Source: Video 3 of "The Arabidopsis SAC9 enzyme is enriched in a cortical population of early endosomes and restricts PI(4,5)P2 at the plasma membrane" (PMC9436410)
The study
The authors study SAC9, a putative phosphoinositide phosphatase of Arabidopsis thaliana. They ask where it sits in the cell and what its loss does to membrane lipids and to endocytic trafficking, using live imaging of tagged proteins, lipid sensors and endocytic markers.

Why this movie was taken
It follows an endocytic protein at the plasma membrane in plants with and without SAC9. TPLATE-GFP, shown in greyscale, marks the TPLATE complex, which takes part in clathrin-mediated endocytosis. Left panel: wild type. Right panel: the sac9-3 loss-of-function mutant. The cells are epidermal cells of 3-day-old etiolated (dark-grown) hypocotyls, filmed by TIRF microscopy with a 100x objective, which favours signal near the cell surface. 300 time points over 300 s, so about 1 s apart; acquisition time 500 ms. Each panel has a scale bar in the first frame, but its length is not given for the movie (the related still figure uses 5 µm). The labels and bars are absent from the last frame.

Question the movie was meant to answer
How are TPLATE-GFP spots distributed at the plasma membrane, and how do they behave over time, in wild type and in sac9-3?

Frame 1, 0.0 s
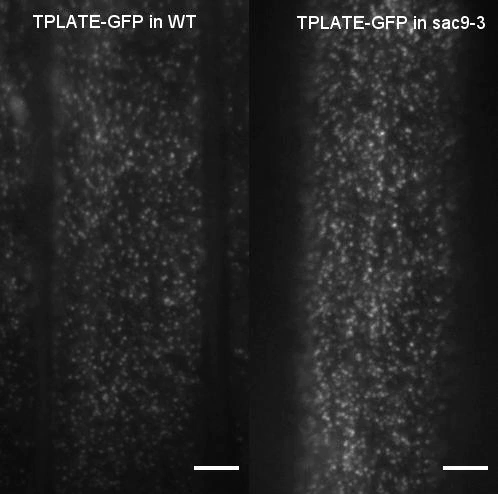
Beneath the outer wall of these elongating hypocotyl cells, the plasma membrane is taking in cargo at many small clathrin-coated sites. From other work, the TPLATE complex is a plant endocytic adaptor of eight subunits that sits at the rim of the growing coat, helps bend the membrane, and leaves as the vesicle departs, usually before clathrin does [PMC8691179]. Each TPLATE-GFP spot is therefore probably one endocytic site, though a single frame cannot show whether it is assembling, productive or stalled.

PI(4,5)P2 helps recruit endocytic adaptors, and root extracts of sac9 mutants hold about four times the normal amount [PMC8717918]. The experiment asks whether losing this putative phosphatase alters how many sites form and how long they keep TPLATE.

At the start, both genotypes recruit TPLATE: discrete foci cover the exposed membrane of the wild-type and sac9-3 cells and fade out at the cell flanks, where the membrane curves out of the TIRF field. The sac9-3 foci are about 1.5 times brighter, and some merge into short clusters, but they are not more closely packed than in wild type. Extra brightness could mean more TPLATE per site, but expression level or TIRF angle could also produce it, and turnover needs the coming frames.

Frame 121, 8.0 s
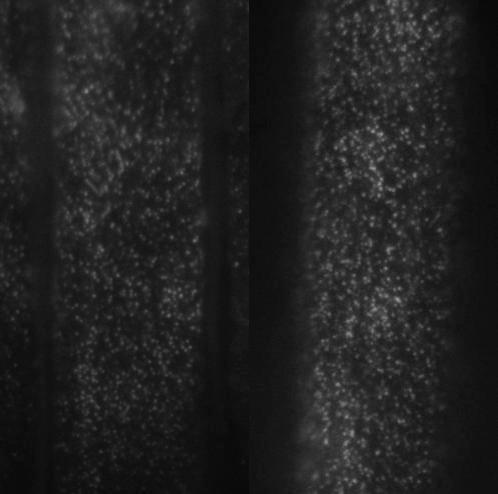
The endocytic sites are recruiting and losing TPLATE asynchronously in both genotypes, so the membrane keeps a similar population while individual members change. Many foci hold their position across several seconds, as expected for coats anchored to the membrane rather than vesicles travelling in the cytoplasm. Others fade or appear: in sac9-3, part of the bright central column has dimmed and neighbouring foci now stand out, while the crowded patch near the right flank of the wild-type cell persists.

Loss of SAC9 therefore does not visibly freeze all TPLATE sites, but eight seconds is shorter than a typical site's lifetime, so a difference in dwell time could still be hidden. Dimming in one focus could mean TPLATE release, but also a slight change in focus, which probably explains the streaky look of the upper wild-type membrane. The sac9-3 foci are still brighter, by roughly 40%, although the cell as a whole has already dimmed by about a tenth; they are no denser than the wild-type foci. More TPLATE per site, higher expression or a more favourable TIRF angle could each explain that.

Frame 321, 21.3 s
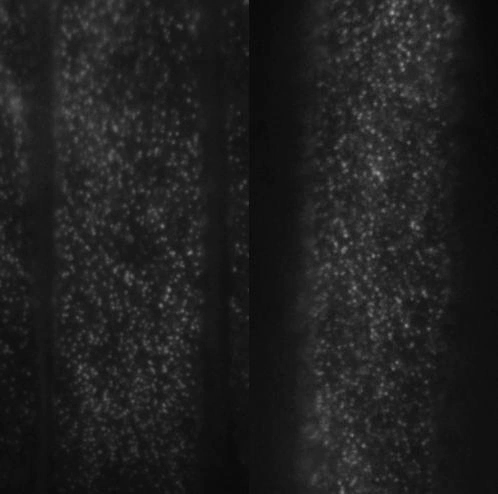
The endocytic sites continue to turn over in both genotypes, and 13 s is long enough for about half of the local pattern to be rewritten. In the wild-type cell, the crowded patch near the right flank has loosened, while distinct foci now fill the middle and lower membrane. In sac9-3, the dense upper-middle group fades gradually, yet a short cluster at its lower end persists and a focus nearer the right flank brightens in the last few seconds. Individual sac9-3 sites therefore still gain and lose TPLATE.

Most of the sac9-3 fading, however, is shared by the whole cell: since the start, the foci and the glow between them have lost about a quarter together, fastest in the first seconds. Independent coats would not release TPLATE in step, and blurring would weaken the foci more than the glow. Bleaching, or the membrane receding slightly from the evanescent field, probably explains it; the wild type does not dim in parallel, so the two fields were not lit or placed identically.

The sac9-3 foci are now less than a fifth brighter than the wild-type foci, so brightness is weak evidence for greater recruitment. Dwell times still need single-site tracking.

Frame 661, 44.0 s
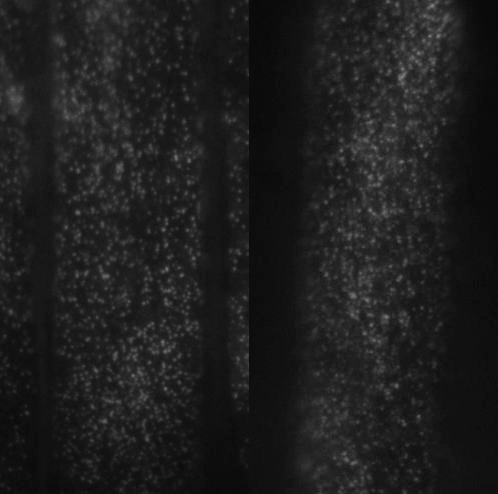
Both cells keep replacing their TPLATE sites while holding the overall population roughly steady. These 23 s approach the lifetime of a typical plant endocytic site known from other work, and few individual foci can now be matched with confidence to the earlier pattern. In sac9-3, the short upper-middle cluster does not persist as a fixed structure: it spreads into separate foci, others brighten beside it around 36 s, and by 44 s the group is diffuse. The bright focus nearer the right flank has also gone. This argues against a general arrest of TPLATE release without SAC9, though a modest change in dwell time would escape notice in so crowded a field.

The sac9-3 foci now concentrate along a broad band from the upper right flank into the mid-cell, and the wild-type foci in its lower membrane. Because whole regions brighten and blur together, membrane tilt or depth within the evanescent field probably explains this better than regional recruitment. Density still shows no clear genotype difference by eye.

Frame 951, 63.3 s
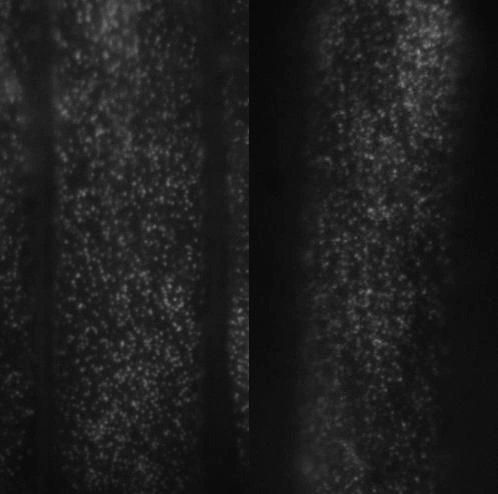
The endocytic sites in both genotypes keep exchanging members around a steady population, and the sac9-3 cell now shows both sides of that exchange. A bright focus pair near its mid-cell fades within about 6 s of its peak at 47 s, while a compact group of foci just above it gains from about 51 s, stands out by 57 s and holds position to 63 s. A tight cluster just below the pair also stays in place throughout, brightest near 51 s and fading by 63 s. That fits coats fixed in the membrane that load and release TPLATE locally, without drifting laterally. It extends the case against general arrest, but does not measure whole lifetimes, since the pair's birth and the group's end fall outside this window.

In the wild-type cell, the lower-membrane population persists and a tight group sharpens near its right flank; the adjoining cell's edge also brightens.

The lower sac9-3 membrane dims slightly and stays hazy toward the flank opposite the band, where a faint curved streak appears at 60 s, perhaps aligned foci or underlying cytoplasm. Poor focal contact probably explains that haze, so sparser foci there are not evidence of reduced recruitment.

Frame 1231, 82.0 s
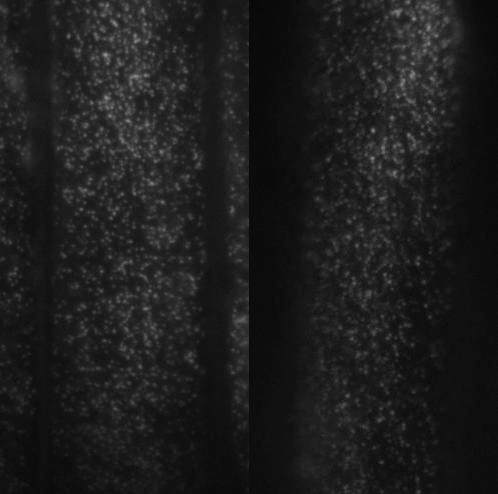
The wild-type cell's upper membrane, streaky until about 66 s, resolves into a dense field of TPLATE foci by 69 s and sharpens further, while its lower membrane dims and blurs. So many sites would not assemble in one region and disassemble in another together within seconds. Probably the cell surface tilted or shifted through the evanescent field, revealing sites already present. The earlier lower-membrane concentration of wild-type foci was therefore not a regional preference.

Individual sites still turn over beneath this shift. The compact sac9-3 group that stood out at 57 s stays until about 71 s and is largely gone by 73–76 s, so it was prominent for roughly 15–20 s before losing TPLATE or, less likely, dropping out of focus. In the wild type, a short cluster in the upper membrane holds position from 69 to 82 s.

The lower sac9-3 streak is lost after 69 s, and discrete foci emerge from the haze, supporting poor focus there over missing recruitment. Where the two cells are equally well focused, the sac9-3 foci are slightly sparser than the wild-type foci, by about a tenth, which speaks against excess recruitment.

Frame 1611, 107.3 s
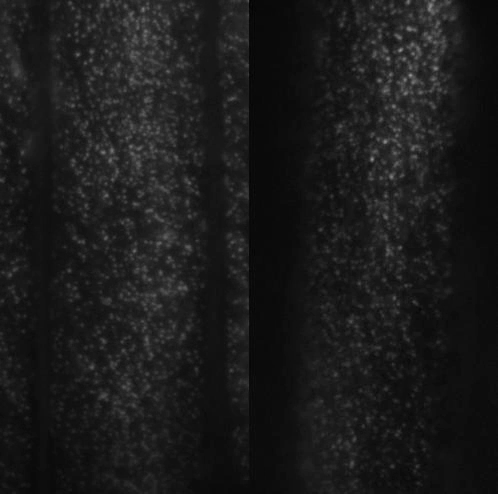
The wild-type cell now shows an endocytic neighbourhood outlasting the individual coats in it. A short cluster in its upper membrane stays in place, peaks around 86 s, weakens by 95 s and is no longer distinct by 99 s. If it is the cluster seen from 69 s, TPLATE stayed there for roughly 25 s, within the range known for plant endocytic sites, though several neighbouring coats could be overlapping. In contrast, a looser patch near mid-cell persists throughout while its internal pattern of foci changes. This could be a local hotspot of repeated coat assembly, or simply membrane lying closer to the coverslip.

The sac9-3 foci also rearrange. Those in its upper half become brighter and crisper by 103–107 s while mid-cell and lower foci dim. Because whole regions change together, and the upper wild-type membrane grows hazier over the same seconds, shifting focal contact remains likelier than redistributed recruitment. The bright upper sac9-3 foci therefore do not establish excess recruitment, and no general arrest is visible.

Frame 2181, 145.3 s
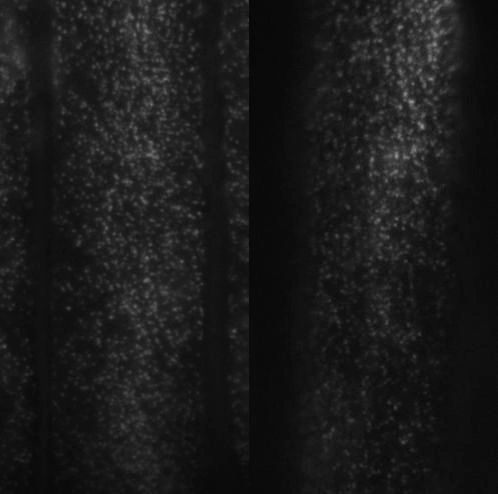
Both cells keep exchanging TPLATE sites over 38 s, long enough by typical plant lifetimes to replace most of the coats present at 107 s. The looser wild-type mid-cell patch blends into its surroundings by about 110–115 s, while foci crowd together in a different patch lower in the mid-cell by 116–120 s. The idea of one lasting assembly hotspot is therefore weaker, and closer membrane contact or a temporary cluster explains each patch as well.

In sac9-3, a small bright group of foci within the central band stays in place from about 117 s to 129 s while its members change: the lower focus joins at about 122 s and fades by 130–132 s. That fits neighbouring coats loading and releasing TPLATE on staggered schedules. The upper right band becomes brighter and hazier from about 126 s to 135 s, then holds. Because foci and the background between them rise together, that membrane probably moved within the evanescent field. The sparser sac9-3 foci toward the opposite flank and lower cell could be fewer sites or poorer contact, so counts should compare only equally focused membrane.

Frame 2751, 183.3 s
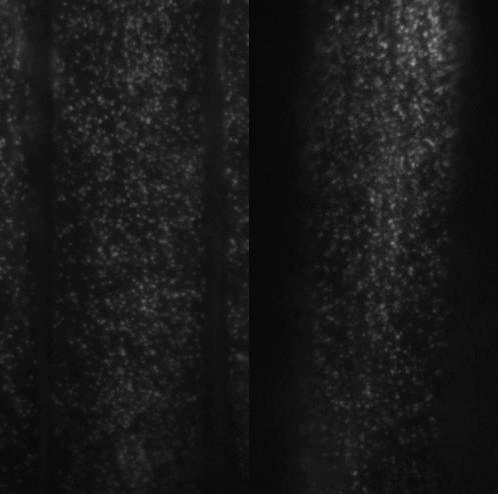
The endocytic sites keep turning over in both genotypes, and after 38 s most coats have probably been replaced. In the wild-type cell, a small bright group of foci near mid-cell holds the same position at 164 and 171 s, then is no longer distinct by 177 s, consistent with anchored coats losing TPLATE within seconds.

The sac9-3 membrane toward the opposite flank and in the mid-to-lower cell, sparse at 145 s, now shows many more discrete foci. This favours poor focal contact over a lasting shortage of sites there, although new recruitment could contribute. The upper right membrane stays brightest throughout, but its individual foci rearrange, so the lasting brightness is not one set of stalled coats. A short curved streak near that flank at 183 s may be aligned foci.

The wild-type foci have become dimmer and more evenly spread, probably through bleaching or a small focus shift. The stronger sac9-3 signal is therefore still not evidence of greater TPLATE recruitment per site.

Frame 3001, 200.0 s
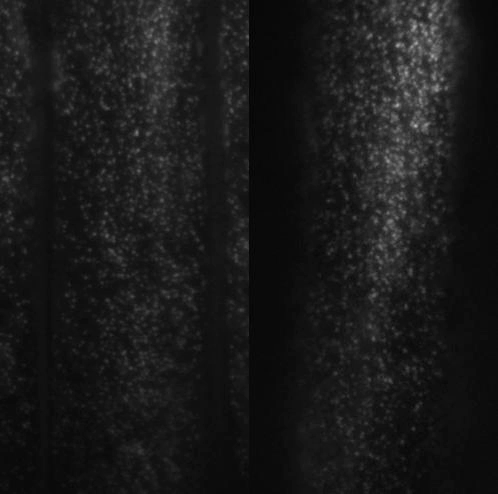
The sac9-3 membrane still renews its TPLATE sites, while a larger movement of the cell surface probably changes which sites are lit. From about 191 s the foci from the upper right flank into the mid-cell brighten into one continuous band. Because the haze between them rises too, closer contact or a change in depth explains this better than simultaneous recruitment to many independent coats. The gain comes late in the recording, so bleaching is not what dominates the sac9-3 signal here.

Within the band, the short curved streak seen at 183 s stays in place, shrinks to a compact curved focus over the next few seconds and is lost by about 189–190 s. That favours a few adjacent coats releasing TPLATE one after another over cytoplasm streaming past or a stable membrane structure. A small group near the same flank stands out at 197 s and holds its place at 200 s, consistent with anchored coats.

The wild-type foci keep rearranging too, and their upper membrane becomes hazier by 200 s. Neither genotype shows an arrest, and the brighter band remains weak evidence for excess recruitment in sac9-3.

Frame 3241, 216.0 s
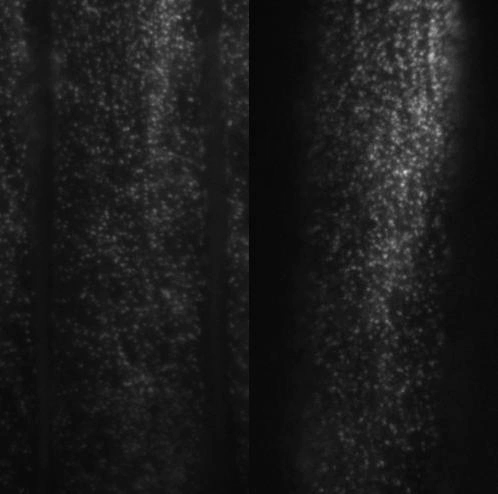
The endocytic sites keep turning over in both genotypes within an uneven contact zone. In sac9-3, the small group near the right flank that held its place at 200 s fades by about 206 s, so its TPLATE signal was prominent for roughly 10 s. Lower in the same band, a compact focus flanked by close neighbours stands out at 213 s and brightens further by 216 s without moving, as expected of coats loading TPLATE in place, although their later release is not yet seen.

From about 200 s, and increasingly to 216 s, the foci along the upper right sac9-3 flank line up into short streaks parallel to the cell's long axis. Aligned coats, a surface ridge or cytoplasm beneath the membrane could each produce them; TPLATE alone cannot distinguish these.

The wild-type upper membrane brightens into a hazy column by 216 s while its lowest part stays dim and loses its foci to blur, which again suggests tilt over redistributed recruitment. Neither genotype shows an arrest.

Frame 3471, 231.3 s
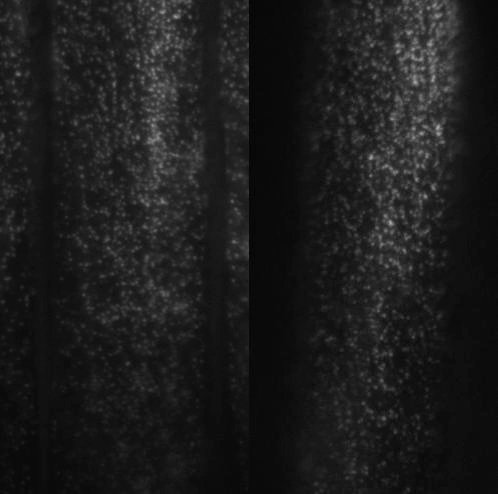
A sac9-3 endocytic site now completes the visible cycle whose start was seen earlier. The compact focus that stood out at 213 s stays bright at 218 s, separates by 219–222 s into a short row of neighbouring foci as it weakens, and is no longer distinct by 224 s, without drifting. Its TPLATE was thus prominent for roughly 10 s, probably just the peak of a longer residence, with several adjacent coats overlapping. As it fades, another focus stands out at the band's inner edge by 224 s and holds its place to 231 s, so loading and loss remain local and asynchronous without SAC9.

The aligned streaks along the upper right sac9-3 flank are strongest near 218 s and break up into more separate foci by 231 s, which favours crowded coats or passing cytoplasm over a lasting structure.

The wild-type upper column, hazy at 216 s, keeps brightening, and its foci gain about as much as the haze around them, while the lower membrane stays dim and blurred. The shared gain probably reflects closer contact and argues against bleaching as the main control of signal there. Neither genotype shows an arrest.

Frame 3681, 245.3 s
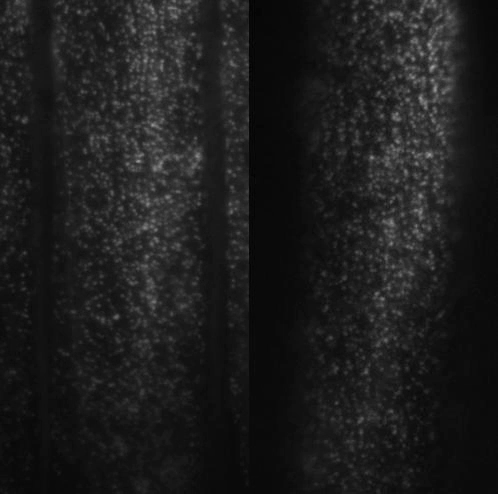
Individual sac9-3 sites continue to load and release TPLATE on their own schedules. The focus at the band's inner edge, prominent since 224 s, stays in place to about 238 s and is only faint by 241–245 s. Its TPLATE was therefore conspicuous for roughly 14–17 s, longer than the roughly 10 s of the previous example. Higher in the band, another focus or tight cluster is bright from 234 to 238 s, then no longer distinct by 241 s. Such spread within one cell shows why a few foci cannot reveal a genotype difference in dwell time, especially when crowding can merge neighbouring coats.

In the wild-type cell, a short row of foci near the right flank strengthens from about 241 s and holds its place to 245 s, consistent with several nearby coats loading together or a local gain in contact. The upper column meanwhile blends into a broader field, while the upper sac9-3 band dims by about a tenth, foci and haze alike; both probably reflect small shifts in contact. Neither genotype shows an arrest.

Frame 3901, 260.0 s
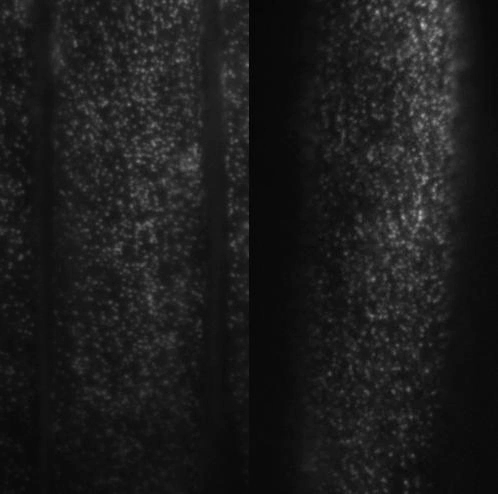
Loss of SAC9 still leaves TPLATE sites anchored and exchanging. Near the right flank of the sac9-3 cell, a short cluster aligned with the long axis stands out from about 246–248 s and holds its place to 260 s, brightest at 258–260 s. The foci making up the cluster shift in relative brightness, the lower part gaining late. Several adjacent coats on staggered schedules therefore probably explain its persistence better than one long-lived or stalled coat, and its end is not yet seen. At the band's inner edge, TPLATE brightens again near 249–252 s at the same place where a focus had faded by 245 s. That could be a second coat assembling at a favoured spot, or the first coat returning into contact, since it never vanished completely.

The wild-type cell shows comparable behaviour. A short vertical cluster below mid-cell stays in place from 245 to 255 s, then weakens by 258–260 s. The row near the right flank loses its inner foci and shrinks to a compact patch against the flank, so its members did not release TPLATE together. These local examples overlap in duration, so they reveal no genotype difference.

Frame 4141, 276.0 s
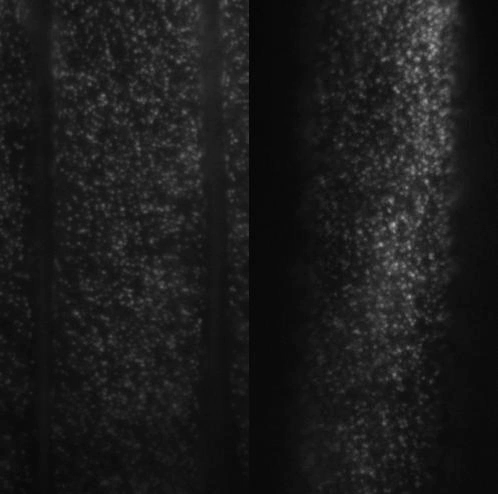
The sac9-3 cluster near the right flank now comes apart one focus at a time. It stays in place to about 266 s; its lower foci are gone by 268 s, while an upper focus lasts to about 273–275 s. TPLATE was therefore conspicuous at that spot for roughly 25 s in all. Its brightest part shifts between adjacent foci on the way, which supports several staggered coats over one stalled site.

Just below, the mid-cell membrane grows hazy at about 268 s, then brightens and resolves into separate foci by 276 s as the haze extends farther down the cell. This order probably reflects the surface tilting through the evanescent field. Cytoplasm carrying unbound TPLATE and passing beneath the membrane could add to the haze, but synchronous recruitment is less likely.

In the wild type, the compact patch against the right flank persists to about 273 s and loosens by 276 s, while other foci rearrange. Both genotypes still release TPLATE locally, and no difference in dwell time is visible by eye.

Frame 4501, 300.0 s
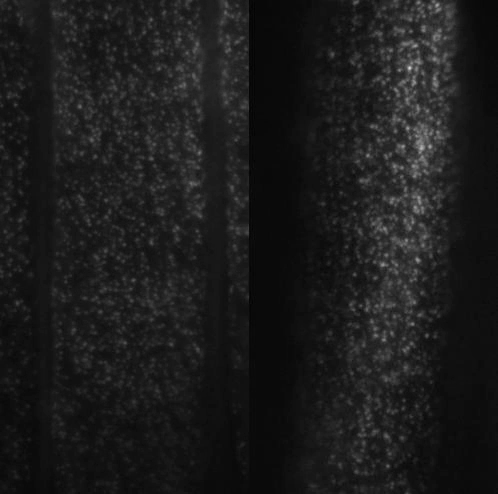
Both cells end the recording still exchanging TPLATE sites within a maintained population, so loss of SAC9 has not visibly stopped coats from loading or releasing TPLATE over five minutes. In sac9-3, the bright mid-cell foci of 276 s are no longer distinct by 280–284 s, and the mid-cell dims until about 286 s. A tight group near the right flank, traceable from about 287 s, stands out most at 295–298 s and is still in place at 300 s. A focus above it, present since about 285 s, becomes conspicuous from 297 s. Regional dimming and brightening probably reflect shifting contact.

In the wild type, foci gather again along the right flank by 280–284 s and remain patchily there to 300 s, so the loosening at 276 s did not end that neighbourhood. The lowest membrane stays dim, probably from poor contact.

Counted over equally focused patches, the sac9-3 foci are about a tenth sparser than the wild-type foci, a small deficit in one cell of each genotype. Whether it is a SAC9 effect, and whether dwell times differ, needs many cells.

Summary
Clathrin-coated sites in the outer plasma membrane of both cells recruit TPLATE, hold it in place and release it asynchronously. Local loss and gain thus maintain a population of foci throughout 300 s. Neighbouring frames share most of their pattern, but the similarity halves in about 13 s in both genotypes and is nearly exhausted by 40–60 s. TPLATE-GFP marks the membrane-anchored phase; neither vesicle scission nor cargo uptake is visible.

At 0 s, foci are dense in both genotypes and about 1.5 times brighter in sac9-3, though not denser. That excess shrinks to under a fifth by 21 s and is almost gone by 44 s, as foci and haze fade together across the sac9-3 cell. Clear wild-type examples include a cluster present from 69 s and gone by 99 s, and a group lost between 171 and 177 s. In sac9-3, a group is prominent from about 51–55 to 71 s, a focus from about 211 to 222 s, another from 224 to about 238 s, and a cluster of staggered foci from about 246 to 273 s.

Superimposed on this turnover, whole regions brighten or blur together, as in the wild-type upper membrane by 69 s and the sac9-3 band from 191 s. This probably reflects membrane moving within the evanescent field.

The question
The movie answers partly. TPLATE forms discrete foci scattered over the exposed membrane in both genotypes (0, 63, 183 and 300 s). These foci stay in place and turn over, so losing SAC9 neither abolishes TPLATE recruitment nor generally arrests release (sac9-3: 211–224 and 246–273 s). The shared half-time of about 13 s gives no sign of slower turnover in sac9-3; it describes the whole pattern and is not a lifetime of single sites.

In equally bright, equally focused patches, the sac9-3 membrane carries about 7–10% fewer foci than wild type, and none of the counts shows an excess. The foci there are again brighter at 183–300 s, in a band along one flank, but uneven contact, expression level or bleaching could explain that. With one cell per genotype, crowded foci and 1 s sampling, neither the small deficit nor the brightness can be assigned to SAC9. A moderate difference in dwell time is not excluded.

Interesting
1. The sac9-3 foci are slightly sparser, although root extracts of sac9 mutants contain about four times the normal PI(4,5)P2 [PMC8717918], a lipid expected to help recruit adaptors. Perhaps misplaced lipid does not support, or competes for, TPLATE; cell curvature or expression could equally give a deficit this small. Confidence is low. Count TPLATE and AP-2 foci in many cells alongside a PI(4,5)P2 sensor.

2. Neighbouring sites seem to load TPLATE in small, staggered groups (sac9-3 at 246–273 s; wild-type patch against the flank at 260–273 s), and one sac9-3 spot brightens again at 249–252 s after fading by 245 s. This could mean locally favourable lipid or cargo patches, chance crowding, or shifting contact. Confidence is low. Test spatial and temporal clustering, and reuse of positions, against random simulations.

3. Conspicuous TPLATE residence varies within one sac9-3 cell, from about 10 s for a focus to about 25 s for a cluster. Short events could be abortive coats, but merged foci or a visible peak within a longer residence are equally plausible; complete events of about 45 s are reported elsewhere [PMC8691179]. Image TPLATE with clathrin light chain and a scission marker, and compare lifetime distributions between genotypes.

4. The upper right sac9-3 foci align parallel to the long axis from about 200 s, most strongly near 218 s, and separate again by 231 s; the upper wild-type membrane shows only weaker alignment. Cortical microtubules could guide coat placement, or a surface ridge or passing cytoplasm could create the pattern. Confidence is low. Image a microtubule marker and a uniform plasma membrane marker together with TPLATE, then apply oryzalin.

